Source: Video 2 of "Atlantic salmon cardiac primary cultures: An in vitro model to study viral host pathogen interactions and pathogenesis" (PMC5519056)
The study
The authors dissociate pre-hatch Atlantic salmon (Salmo salar) embryos with trypsin, plate the material, pick out pieces of heart tissue and culture each one separately. They describe these salmon cardiac primary cultures (SCPCs) and test them as a model for infection with heart-tropic fish viruses.

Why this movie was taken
It is part of the basic description of the live cultures. The authors sort SCPCs into two morphological types, "ex vivo" and "de novo"; this movie is the example of the de novo type. It is a single view of live, unstained tissue with no fluorescent marker, in bright field with phase contrast (the method given for the paper's stills from such videos). Cultures were kept in supplemented L15 medium, at 22°C unless stated otherwise. The age of this culture, the egg source (wild or farmed), the temperature during filming, the frame interval and the scale are not stated. No clock or scale bar is visible in the first and last frames.

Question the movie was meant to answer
What does a live SCPC of this type look like, and does any part of it move, where, and with what rhythm?

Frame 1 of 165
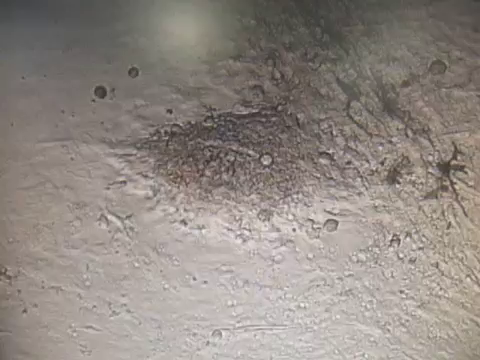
Embryonic salmon heart cells, separated from their organ, have settled into a mixed tissue, and the movie asks whether any of it still beats. The core is a dense, layered mound, opaque because many cells are stacked there, with tapered edges and taut-looking strands along one margin. Around it, flat, elongated cells spread in a thin sheet, probably fibroblast-like or other stromal cells that crawled out over the plastic. Among these lie rounded cells, perhaps loosely attached or dying, and to one side darkly branched cells shaped like melanophores, neural-crest-derived pigment cells that probably came along with the embryonic tissue.

In fish hearts generally, pacemaker cells depolarise spontaneously, gap junctions pass the action potential to neighbours, and the calcium rise makes sarcomeres shorten, so coupled cardiomyocytes twitch together without nerves. "De novo" suggests that this tissue organised itself in the dish rather than keeping the shape of the heart, although one frame cannot show its history.

For now the mound is attached and broadly intact. Without a marker, its cardiomyocytes cannot be told from other cells, and a still frame cannot say whether it is contracted, relaxed or quiescent. If it beats, I would expect the mound to shorten rhythmically and tug on the adjoining sheet.

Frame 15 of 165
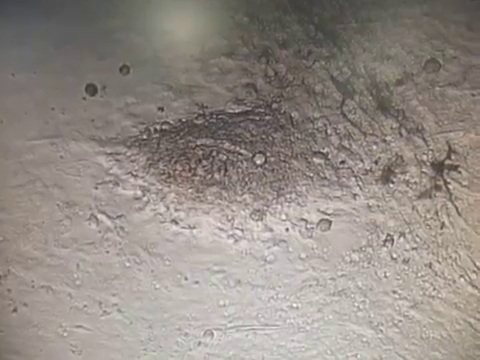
The cell mound is almost entirely at rest here, but the first frames probably catch the end of a recoil. From frame 1 to frames 3 or 4, cells below the mound, on both its flanks and above it settle slightly outward together, while the distant rounded cells and branched pigment cell keep their spacing. After that the neighbours hold their distance to frame 15, and no new shortening appears. The shared shift of mound, stromal sheet, pigment cells and far-off rounded cells is movement of the dish or camera, not contraction.

An outward settling on all sides is what stretched stroma would do as cardiomyocytes let go, so a beat may have ended just as filming began. The movement is small and its contraction lies outside the movie, so this stays a guess. The quiet that follows does not show that the cardiomyocytes are silent, since they may simply be between beats. The strands along the mound's margin stay intact, so the tissue remains anchored, and the pigment cells keep their branches.

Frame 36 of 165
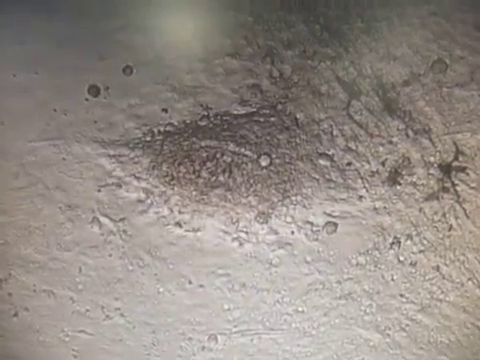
The mound beats in this interval: it shortens once and then lets go, the first complete contraction in the movie. It rests through frame 17; at frame 18 its lower layers abruptly smear, and the rounded cell below, the cells along the lower margin and those on both flanks start toward it. The pull is greatest at frames 21 and 22, when cells on opposite flanks lie about 5% closer together than at rest, and the nearer, diffuse pigment cell is drawn in slightly too. The farther branched pigment cell and the distant rounded cells do not share that pull, so camera drift cannot explain it. Release begins at frame 23, is mostly done by frame 26 and complete by about frame 29, and the neighbours stay there to frame 36, apart from drift.

Probably coupled cardiomyocytes within the mound fired together: calcium entered, sarcomeres shortened, then calcium was cleared and the stretched tissue recoiled. The surrounding sheet seems to be pulled passively through its attachments, since movement fades with distance. Crawling or stromal tension would be unlikely to pull and release so quickly, if this is ordinary video speed.

The earlier still stretch was therefore probably a pause between beats. One complete beat does not establish a rhythm.

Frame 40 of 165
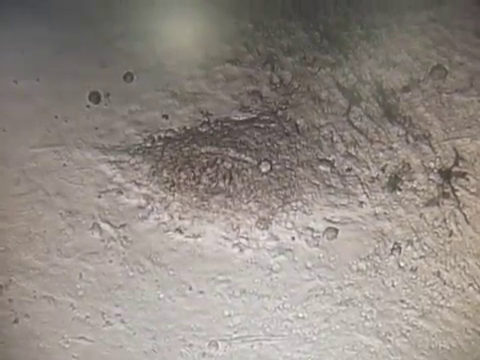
The mound remains in the relaxed state it reached after its beat, with no second contraction. The dense core, the bright cell resting on it, the rounded cell below, the cells along the lower margin, the pigment cells and the distant rounded cells move together as shared drift. The neighbours keep their distance from the core, so no early pull is building.

Quiet between beats is expected: in fish hearts generally, cardiomyocytes clear calcium and regain excitability while pacemaker cells drift back toward threshold. Probably the same is happening here, though neither voltage nor calcium is visible. The recovered spacing also suggests that the first contraction stretched its attachments elastically without detaching the tissue.

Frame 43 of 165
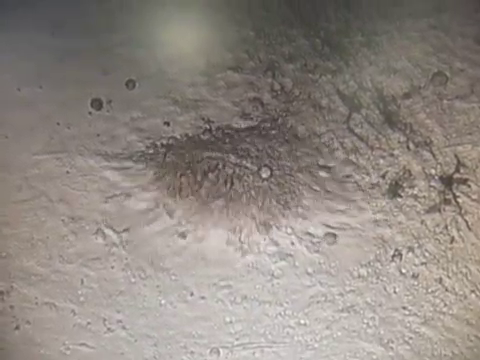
The mound begins a second beat. It holds its relaxed form through frame 42, then at frame 43 its lower cell layers and the stroma bordering them abruptly smear into streaks that fan out from the core. The rounded cells just below the mound are drawn toward it, while the distant rounded cells and branched pigment cell stay sharp and follow only the shared drift. Compression probably exaggerates the smear, but drift would not confine it to the mound's surroundings.

An onset within one frame suits coupled cardiomyocytes excited almost together, probably by an action potential spreading through gap junctions and releasing sarcomere shortening. The adjoining sheet is probably towed passively, as before.

This beat starts 25 frames after the first, which suggests spontaneous repetition, but two beats cannot establish regularity, and relaxation has not yet appeared.

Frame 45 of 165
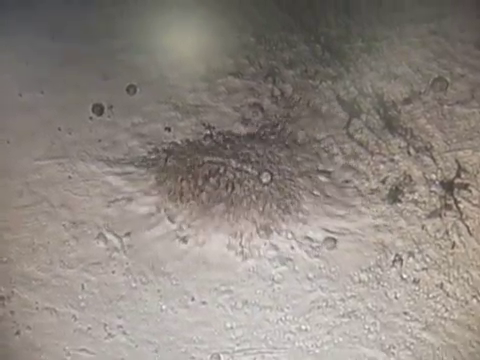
The second contraction is still in its shortening phase: the mound keeps pulling its neighbours inward and has not let go. The whole field drifts together, carrying the distant rounded cells and the branched pigment cell by nearly the same amount. Against that drift, the rounded cell below and the cells along the lower margin move clearly closer to the core, and those on the pigment-cell side follow. The faint rounded cell just above the upper margin and the diffuse pigment cell are drawn in by smaller amounts.

Pull from the upper side as well as the lower suggests that the mound shortens as a whole and tugs on its attachments, rather than one edge twitching. The lower sheet gives more than the upper, perhaps because it is more firmly tied to the mound or less firmly held to the plastic. Probably calcium is still high in coupled cardiomyocytes, so cross-bridges keep pulling after the abrupt onset. The streaked lower layers remain, and recoil is needed to complete this beat.

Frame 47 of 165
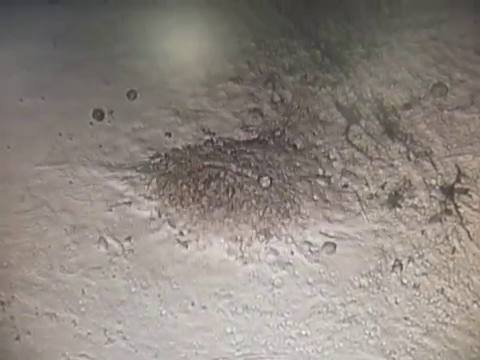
The mound reaches the peak of its second beat. Between frames 45 and 46 the cells along the lower margin and on the pigment-cell side take a further clear step toward the core, and the rounded cells below and above and the diffuse pigment cell come in by smaller amounts, while the distant rounded cells and branched pigment cell follow only drift. From frame 46 to 47 the neighbours hardly move relative to the core, so shortening has stopped, with no recoil yet. Cells on opposite flanks of the mound are now about 5% closer together than at rest.

At frame 46 the streaked layers regain fine detail, including a thin process reaching from the mound toward the diffuse pigment cell. Slower tissue would look sharper, but refreshed compression could do the same and could pack several frames of movement into this one step, so this is not growth or new attachment. Probably cross-bridge force is now roughly balanced by the stretched attachments. The sheet and its strands remain joined to the mound, with no visible tearing.

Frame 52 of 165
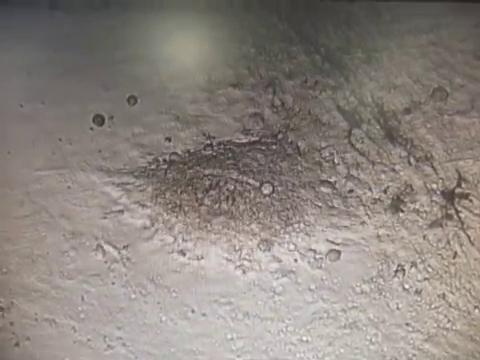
The mound lets go, so the second beat now has both its phases. Between frames 47 and 52 the rounded cell below the mound moves away from it, beyond the drift shared by the distant rounded cells and the branched pigment cell. Small cells along the lower margin and on the pigment-cell side also spread outward, and the rounded cell above the upper margin recoils by a smaller amount.

This supports frame 47 as the turning point. Most of the release is spread over frames 48 to 51, about as long as the pull took to build, so in this beat contraction and relaxation look similarly paced at the movie's sampling. Probably cardiomyocytes return calcium to internal stores and export it by sodium-calcium exchange, while the stretched stroma pulls the tissue back out.

The upper-margin strand and a rounded cell at the lower edge sharpen at frame 51, probably through slower motion or refreshed compression, not new structure. The attachments have survived both beats; a third is needed to judge rhythm.

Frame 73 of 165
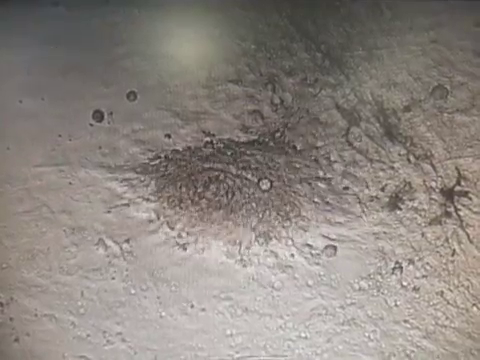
The mound rests after its second beat, then begins a third, which strengthens the case for a repeating rhythm. Through frame 67 its spacing to the rounded cells and pigment cells stays steady apart from drift. At frame 68 its lower layers smear and the neighbours start inward, and by frames 71 and 72 the mound is most compact. The rounded cell below and the small dark cell on the pigment-cell side have moved clearly inward and the one above the upper margin slightly so, whereas the distant rounded cells show only drift. By frame 73 the pull has begun to ease, though most of the shortening remains.

This onset comes 25 frames after the second, matching the gap between the first two. Such repetition favours spontaneous pacemaking, probably cells that drift to threshold and excite coupled cardiomyocytes, over chance twitches. The pale line along the upper margin disappears as the mound shortens, probably because thickening or tilting tissue refracts light differently; compression may contribute, so this is not evidence of tearing.

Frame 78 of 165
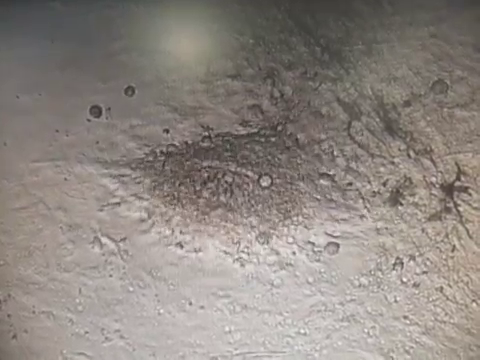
The mound releases its third beat, so this contraction too has both phases. The mound keeps most of its shortening to frame 74. Over the next two frames, the rounded cell below and the small dark cell on the pigment-cell side move outward, while the distant rounded cells and branched pigment cell follow only the shared drift. Most of the recoil is complete by frame 76, with a small remainder to frame 78. Upper-side recoil is again smaller.

Probably falling calcium lets cross-bridges detach, and the stretched stroma pulls the cardiomyocytes back to length. Three contract-and-release cycles fit repeated excitation of a coupled group better than isolated twitches. Release takes about four frames from the peak, much as in the second beat, so the relaxation seems to run the same course each time.

The pale line along the upper margin returns at frame 76, which supports a reversible optical effect of tissue shape rather than tearing, although refreshed compression sharpens the mound's texture at the same moment.

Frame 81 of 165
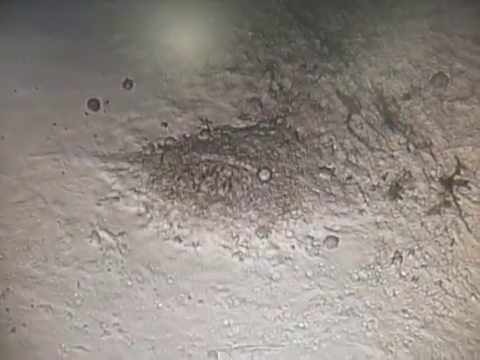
The mound stays relaxed after its third beat. From frame 78 to 81, the bright cell on it, the rounded cells above and below, the pigment cells and the distant rounded cells all move by nearly the same amount, so this is shared drift. Neighbours barely move farther out and are not drawn back in, which suggests that visible recoil was essentially complete by frame 78. The pale line along the upper margin also persists, which fits its being a feature of the relaxed tissue shape, and the strands there remain attached.

Probably the cardiomyocytes now hold calcium too low for many cross-bridges to form, while any pacemaker cells drift toward threshold; neither is visible here. If the 25-frame spacing of the last two gaps holds, the next beat should begin around frames 93 to 95. An onset well outside that window would argue against a steady rhythm.

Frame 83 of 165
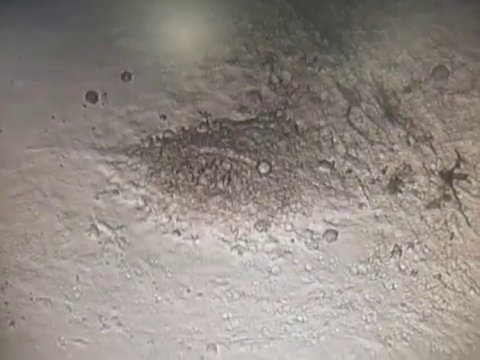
The mound is still resting between its third beat and the next. From frame 81 to 83 the bright cell on it and the rounded cell below its lower margin shift together, keeping their spacing. The pigment cells and distant rounded cells follow nearly the same course. The distant cells on the side away from the pigment cells move slightly farther, but this gradient spreads the whole field apart rather than converging on the mound, so it suits a camera moving closer better than a pull by the tissue.

The pale line along the upper margin remains, and the mound's lower layers show no new streaking, both consistent with relaxed tissue. The quiet is about ten frames short of the predicted window, with no early or extra twitch that I can detect. Probably the cardiomyocytes are becoming excitable again while pacemaker cells approach threshold, although a very weak local contraction could be hidden by the drift.

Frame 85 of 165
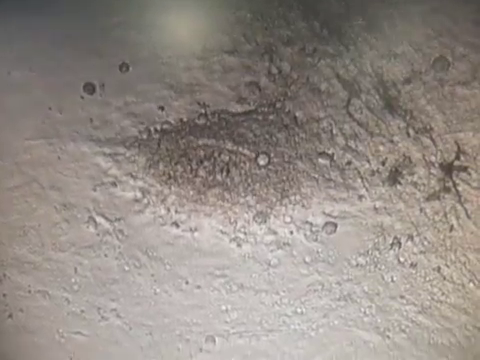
The mound stays relaxed, with no fourth beat by frame 85, so this pause is still compatible with an onset around frames 93 to 95. The bright cell on the mound, the rounded cell below it and the diffuse pigment cell shift together with the distant rounded cells, continuing the shared drift. The small leftover differences spread the field slightly apart, most clearly between cells far from the mound. A contraction would instead draw the nearest neighbours inward, so a slight change in camera distance is more likely.

The mound's lower layers keep their fine texture, as expected of relaxed tissue. The thin processes running toward the pigment cells also keep their course, with no sign of a new tug. Probably the cardiomyocytes remain at low calcium while pacemaker cells approach threshold, but the movie cannot show either directly.

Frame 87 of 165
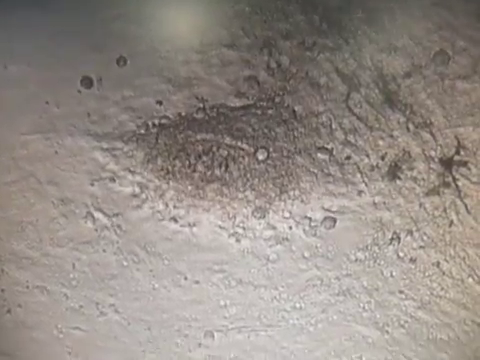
The mound stays relaxed through frame 87, with no fourth beat. The bright cell on it, the rounded cells above and below and both pigment cells move by nearly the same amount as the distant rounded cells, so this is shared drift, and the neighbours keep their distance from the core. The mound's fine texture softens slightly, but so does the tissue around it, unlike the local smearing at the second and third beats, so faster drift or compression is the likelier cause.

About 19 frames have now passed since the third beat began, still short of the 25 that separated each earlier pair. The tissue is therefore not late, and this quiet neither supports nor weakens a steady rhythm. Probably pacemaker cells have not yet reached threshold; frames 93 to 95 remain the test.

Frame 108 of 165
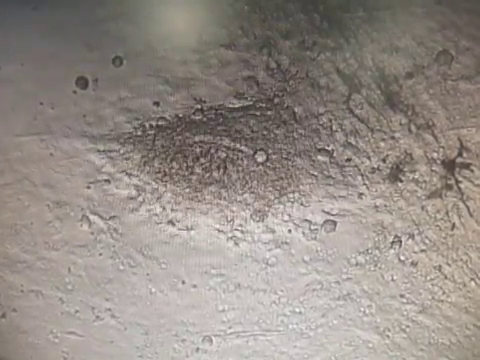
The mound beats a fourth time and relaxes again. It stays at rest through frame 94; at frames 95 to 96 its lower layers streak and its body becomes more compact, and the rounded cell just outside its lower edge and the diffuse pigment cell are pulled inward. The branched pigment cell and distant rounded cells keep their spacing, so the pull is local. The shortening holds to about frame 99, release is well advanced by frame 101 and looks complete by frame 105, with little change to frame 108.

The onset falls at the end of the predicted window or one frame past it. Timed at half-shortening, which is less affected by the gradual start of the third beat, the gap is 26 frames, against 25 and 26 before. The rhythm is therefore steady to within a frame or so, as expected if pacemaker cells reach threshold at a regular pace and excite the same coupled cardiomyocytes.

The pale upper-margin line fades and returns again, whereas the one across the mound stays visible during contraction, so only the former follows the beat.

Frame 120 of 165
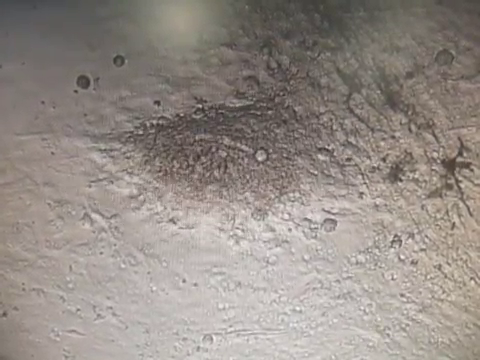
The mound rests after its fourth beat and then appears to begin a fifth. Through frame 118, it and its neighbours keep their spacing and the pale upper-margin line stays bright. By frame 120 that line has thinned and faded, and the lower layers and bordering stroma have smeared, while the distant rounded cells and branched pigment cell stay sharp. This matches the start of the earlier beats, although the rounded cell below has not yet moved inward beyond the shared drift and compression may exaggerate the smear.

If the beat is confirmed, its onset comes about 24 to 25 frames after the fourth, in line with the earlier gaps. The beats then give no sign of the progressive slowing that steady cooling might cause. Probably pacemaker cells have again reached threshold and excited coupled cardiomyocytes, whose rising calcium is starting sarcomere shortening. Inward pull and recoil still have to follow.

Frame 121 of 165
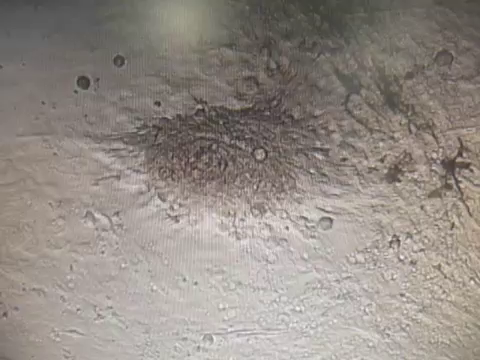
The mound is now clearly in its fifth contraction: the inward pull missing at frame 120 has arrived. In one frame the rounded cell below the mound moves toward the core, and the small cells along the lower margin rise toward it. The rounded cell above appears to shift slightly inward too, though that is near my measurement limit. The distant rounded cells barely move, so drift cannot explain this. The smear at frame 120 was therefore a real onset, and the pull arrives 25 frames after that of the fourth beat, keeping the rhythm.

The pale upper-margin line has given way to a darker, inward-bowed edge, as expected if shortening tissue thickens or tilts there. Strands fan out from the core, probably straightened as coupled cardiomyocytes pull on their attachments while calcium is high. Sharpening across the whole field suggests refreshed compression, so the newly crisp strands are not new structure. Recoil has not yet appeared.

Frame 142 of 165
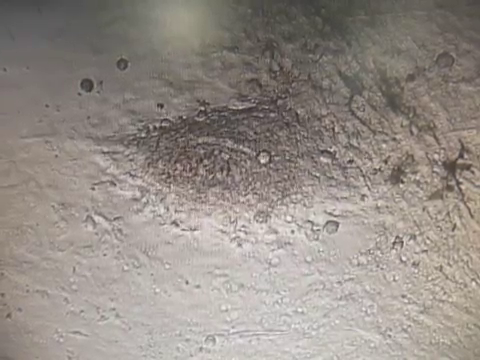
The mound completes its fifth beat and returns to rest. It stays shortened through about frame 125, then lets go. By frame 128 the rounded cell below has moved outward beyond the drift shared by the distant rounded cells. By frame 131 the lower margin has spread again and the upper edge has lost its inward bow, with its pale line restored. Spacing then changes little to frame 142.

Probably calcium stays high enough to sustain cross-bridges for several frames, then falls, so that the stretched stroma can pull the cardiomyocytes back out. The strands fanning from the core at frame 121 give way to granular texture as the mound relaxes. That fits slackening after tension, but leftover motion smear could look similar, so my reading of them as straightened strands remains unproven.

About 21 to 22 frames have passed since this beat began, a few short of every earlier gap. No sixth onset is visible and none is due; earlier spacing places it around frames 145 to 148.

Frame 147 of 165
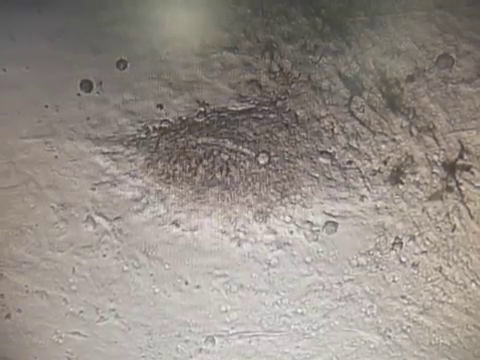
The mound has no confirmed sixth beat by frame 147, though one is probably starting. Through frame 145 the neighbours keep their spacing. At frames 146 and 147 the rounded cell below and the small cells along the lower margin and flanks shift slightly inward, by about a tenth of the travel in earlier beats, while the distant rounded cells and branched pigment cell follow only drift. The upper margin keeps its relaxed shape without the inward bow seen in the fifth contraction, although its pale line looks somewhat thinner at the end. The lower layers turn softer and more streaked, as at earlier onsets, but compression could add to this.

If this marks an onset, the pause is about 25 to 27 frames, in line with the earlier gaps. Probably pacemaker cells have just excited cardiomyocytes that have not yet developed enough force to stretch their attachments far. Larger inward movement of the neighbours in the next frames would confirm a new beat.

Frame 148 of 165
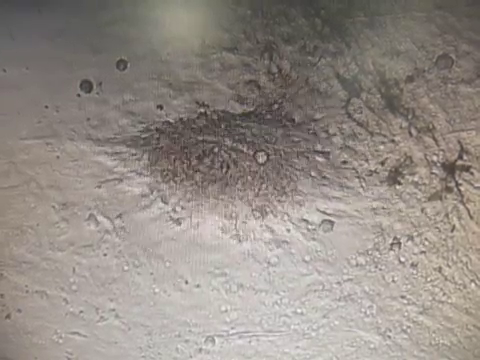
The mound is now clearly in its sixth contraction, so the streaking at frame 147 was probably its onset. The bright cell on the mound and the rounded cell below both move toward the core, and small cells along the lower margin rise toward it. The distant rounded cells hold still, so this is a local pull, not drift. The upper margin again loses its pale line and bows inward as in the fifth beat, suggesting that much the same coupled cardiomyocytes shorten each time against the same attachments.

The pull arrives 27 frames after that of the fifth beat, within a frame or two of every earlier gap, which supports spontaneous pacemaking with little variation. Probably calcium is high and cross-bridges are pulling. Refreshed compression may pack several frames of movement into this one, so shortening speed cannot be judged. The pale line across the mound breaks up slightly here, probably as the tissue beneath it changes shape. Recoil has not yet appeared.

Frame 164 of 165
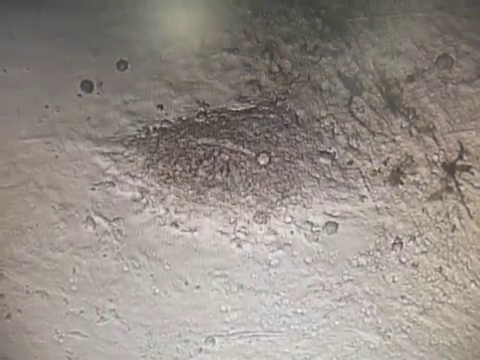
The mound releases its sixth beat and rests again. It stays shortened to about frame 152, loosens from frame 153, and has largely recoiled by frame 156: the rounded cell below moves outward, the bright cell on the mound shifts back, and the upper margin loses its inward bow as its pale line returns. The distant rounded cells and branched pigment cell barely move, so the recoil is local. Little changes afterward to frame 164.

Probably calcium falls after a brief plateau, cross-bridges detach, and stretched attachments restore cardiomyocyte length. No seventh beat appears, but only about 16 to 18 frames have passed since the sixth began, so none is due.

Timed at half-shortening, the six beats are 25 to 27 frames apart, 26 on average, and the releases keep the same spacing. Each beat brings opposite flanks about 4 to 6% closer, with no trend. This supports a spontaneous, regular rhythm in one coupled mound, with the surrounding sheet probably towed passively. The true rate remains unknown without a frame interval, and neither the pacemaker cells nor calcium is visible.

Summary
A mound of embryonic salmon heart tissue, cut off from the body, beats while anchored in a thin sheet of probable stromal cells. It contracts six times, starting at frames 18, 43, 68, 95–96, 119–120 and 146–147; the first three frames probably also catch the end of an earlier recoil. Each time the mound becomes more compact, bringing cells on opposite flanks about 4–6% closer, then recoils, with release largely complete by about frames 26–29, 51, 76, 105, 131 and 156. Distant rounded cells and the branched pigment cell follow only camera drift and a slow enlargement of the view, so the pull is local.

Probably pacemaker cells reach threshold and excite cardiomyocytes coupled by gap junctions. In zebrafish, cells from a ring at the venous pole of the heart fire spontaneously, while neighbouring cells stay quiet when isolated (PMC3473062); whether such cells came along in this mound is unknown. Calcium presumably rises, sarcomeres shorten, and as calcium falls the stretched attachments help restore length. Between beats the tissue rests at steady spacing, and I see no tearing or detachment. Voltage, calcium and cell identity are not visible.

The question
The movie answers this partly. It clearly shows a dense, opaque mound with tapered edges, surrounded by spread cells, rounded cells and branched, probably pigmented cells (frame 1). The mound moves, and its neighbours follow, most strongly on the two flanks and along the lower margin, less on the upper side; compare relaxed frames 81 and 164 with contracted frames 47, 121 and 148. Shortening lies within the mound while the bordering sheet is stretched, which supports passive towing of the sheet. Rhythm is regular: at half-shortening the beats are 25 to 27 frames apart, 26 on average, and the mound stays more than half shortened for 5 or 6 of those frames. Beats per minute cannot be given without a frame interval. One view also cannot show how this tissue formed, so it does not test the "de novo" label, and drift and compression could hide weak beats elsewhere.

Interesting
First, the fourth, fifth and sixth beats hold near full shortening for about four or five frames before recoil, whereas the first three build over about four frames to a brief peak. A hold could reflect a long action potential and slow calcium clearance, but compression that delays and then refreshes movement may create much of the difference. I am sure of the similar total length, less of the shape or its cause. High-speed calcium imaging, with blockers of calcium reuptake or sodium-calcium exchange, would test it.

Second, in every beat the pale line along the upper margin fades, the edge bows inward, and both recover, and the pattern of pull is nearly the same. The same coupled cells may shorten against the same attachments each time. I am fairly sure of the recurrence, unsure of the mechanism. Voltage mapping, gap-junction block and cutting the edge strands would separate electrical from mechanical causes.

Third, melanophore-like cells lie beside the beating tissue, and the nearer one is tugged slightly in all six beats, so it is mechanically linked to the mound through the sheet. They may be neural-crest derivatives carried over in dissection or settled nearby. I am fairly confident they are pigment cells, not of their origin. Melanophore and neural-crest markers, plus heart-only dissections, would test this.

